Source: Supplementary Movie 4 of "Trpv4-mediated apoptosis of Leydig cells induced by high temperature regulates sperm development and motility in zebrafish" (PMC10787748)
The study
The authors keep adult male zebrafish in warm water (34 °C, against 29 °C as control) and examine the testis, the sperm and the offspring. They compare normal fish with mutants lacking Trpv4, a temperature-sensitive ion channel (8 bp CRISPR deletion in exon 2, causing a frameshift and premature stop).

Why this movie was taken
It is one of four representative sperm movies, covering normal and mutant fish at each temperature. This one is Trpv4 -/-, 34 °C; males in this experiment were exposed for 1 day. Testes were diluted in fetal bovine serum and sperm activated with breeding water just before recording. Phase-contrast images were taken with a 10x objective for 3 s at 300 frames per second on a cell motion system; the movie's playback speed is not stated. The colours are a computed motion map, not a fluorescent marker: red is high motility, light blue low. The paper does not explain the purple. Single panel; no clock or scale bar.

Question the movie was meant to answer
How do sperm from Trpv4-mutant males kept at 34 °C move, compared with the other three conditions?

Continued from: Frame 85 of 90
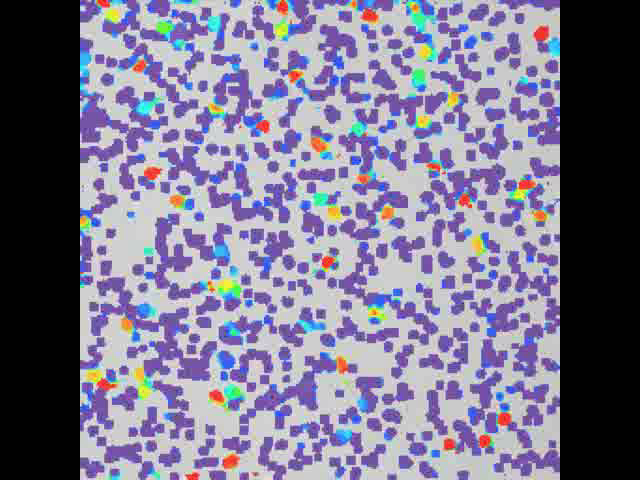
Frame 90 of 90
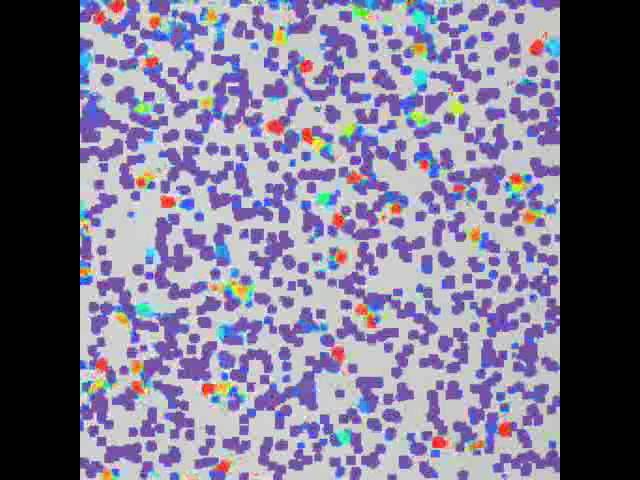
The fast sperm keep swimming to the end, and dips in motility again prove reversible. Right of centre, one dips from high to middle as it moves up, then regains a high score; its neighbour does much the same with little displacement. Above centre, the swimmer that had just fallen to low returns to middle as it moves on, so its dip was brief; another low scorer at the upper left also rises. The cell that faded in place at the left stays low.

Near the centre, one middle scorer becomes high while advancing slightly, and below it another resolves into two high scorers, probably two sperm whose motion had been pooled. Of the three swimmers at the lower right, two move left, one losing some score, while the third descends.

Overall, a minority of these Trpv4-lacking sperm keep flagellum-driven swimming after the warm day, most on straight or gently bending paths and some on wide loops, beside a persistently immotile majority of uncertain identity. Whether heat or mutation changed that balance, or swimming speed, requires the other three conditions.

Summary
These testis cells were diluted in serum and activated with breeding water. In other work, the osmotic drop hyperpolarizes fish sperm and raises calcium [PMC4749565], and dynein then bends the flagellum using ATP.

A minority of the Trpv4-lacking sperm swim from frames 1-6 to frame 90 on many headings. About 48 movers are trackable at a time among roughly a thousand patches, each typically gaining a third to half a patch width per new position. Positions change only about every second frame, so if the movie spans the 3 s recording each is about 67 ms apart. Speed does not fall: the median is the same in each third of the movie, although high scorers drop slightly, from about 35 to 30 per image. Scores follow speed overall, but dip when a sperm passes still cells (44-49, 80-85). Most close passes end in separation (20-30, 36-44, 68-80). Near the centre, one sperm seems to halt against immotile cells and restart (44-58). Left of centre, an elongated mover keeps its length through most of frames 34-90, either two sperm in tandem or one with a conspicuous tail.

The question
The movie answers half: after a day at 34 °C without Trpv4, some sperm still activate and swim fast, so Trpv4 is not essential for propulsion in every sperm. Most paths are straight or gently curved, though about a quarter of long tracks curve clearly and some close wide loops.

The other three clips give a first comparison. An immotile majority is present in all four, so neither heat nor mutation alone explains it. High scorers average about 32 per image here, 22 in normal fish at 29 °C, 3 in normal fish at 34 °C and 19 in mutants at 29 °C. Median speeds of moving cells, relative to this clip, are about 1.1, 0.7 and 0.7. Normal sperm at 34 °C are the outlier: slower, and nearly all circling (about 86% of long tracks curve clearly, against 20-26% in the other three). In these clips the mutant therefore does not show the slow, circling pattern of warm normal sperm. One field per condition, with different cell densities and flow, cannot establish an effect, and the undefined purple and missing scale prevent absolute values.

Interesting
1. Warm normal sperm circle while warm mutant sperm mostly do not. In zebrafish sperm, releasing calcium makes the beat asymmetric and narrows the swimming arcs [PMC4749565], so heat-opened Trpv4 letting calcium in is a possible guess; being closer to the glass, or in stiller fluid, is another. I am sure of the difference between clips, not of its cause. Image flagellar calcium and path curvature in both genotypes at both temperatures, at fixed depth and with several males.

2. Several low scorers drift together by up to about three patch widths (frames 1-88) while the immotile majority stays fixed, so low scores include passive floaters carried by weak flow. More swimmers head against this drift than with it, and they move more slowly over the glass. This could be rheotaxis, the upstream swimming known in mammalian sperm [PMC4031982], or chance. A clip with flow stopped and then started would tell.

3. Motility is graded rather than all-or-none: middle scorers mostly swim at intermediate speed, and a few low scorers creep against the drift. The fixed cells could be spent or unactivated sperm, or immature and somatic testis cells. I am fairly sure of the gradation, unsure of identity. Stain for viability, DNA content and flagella, and compare stripped sperm with dispersed testis.

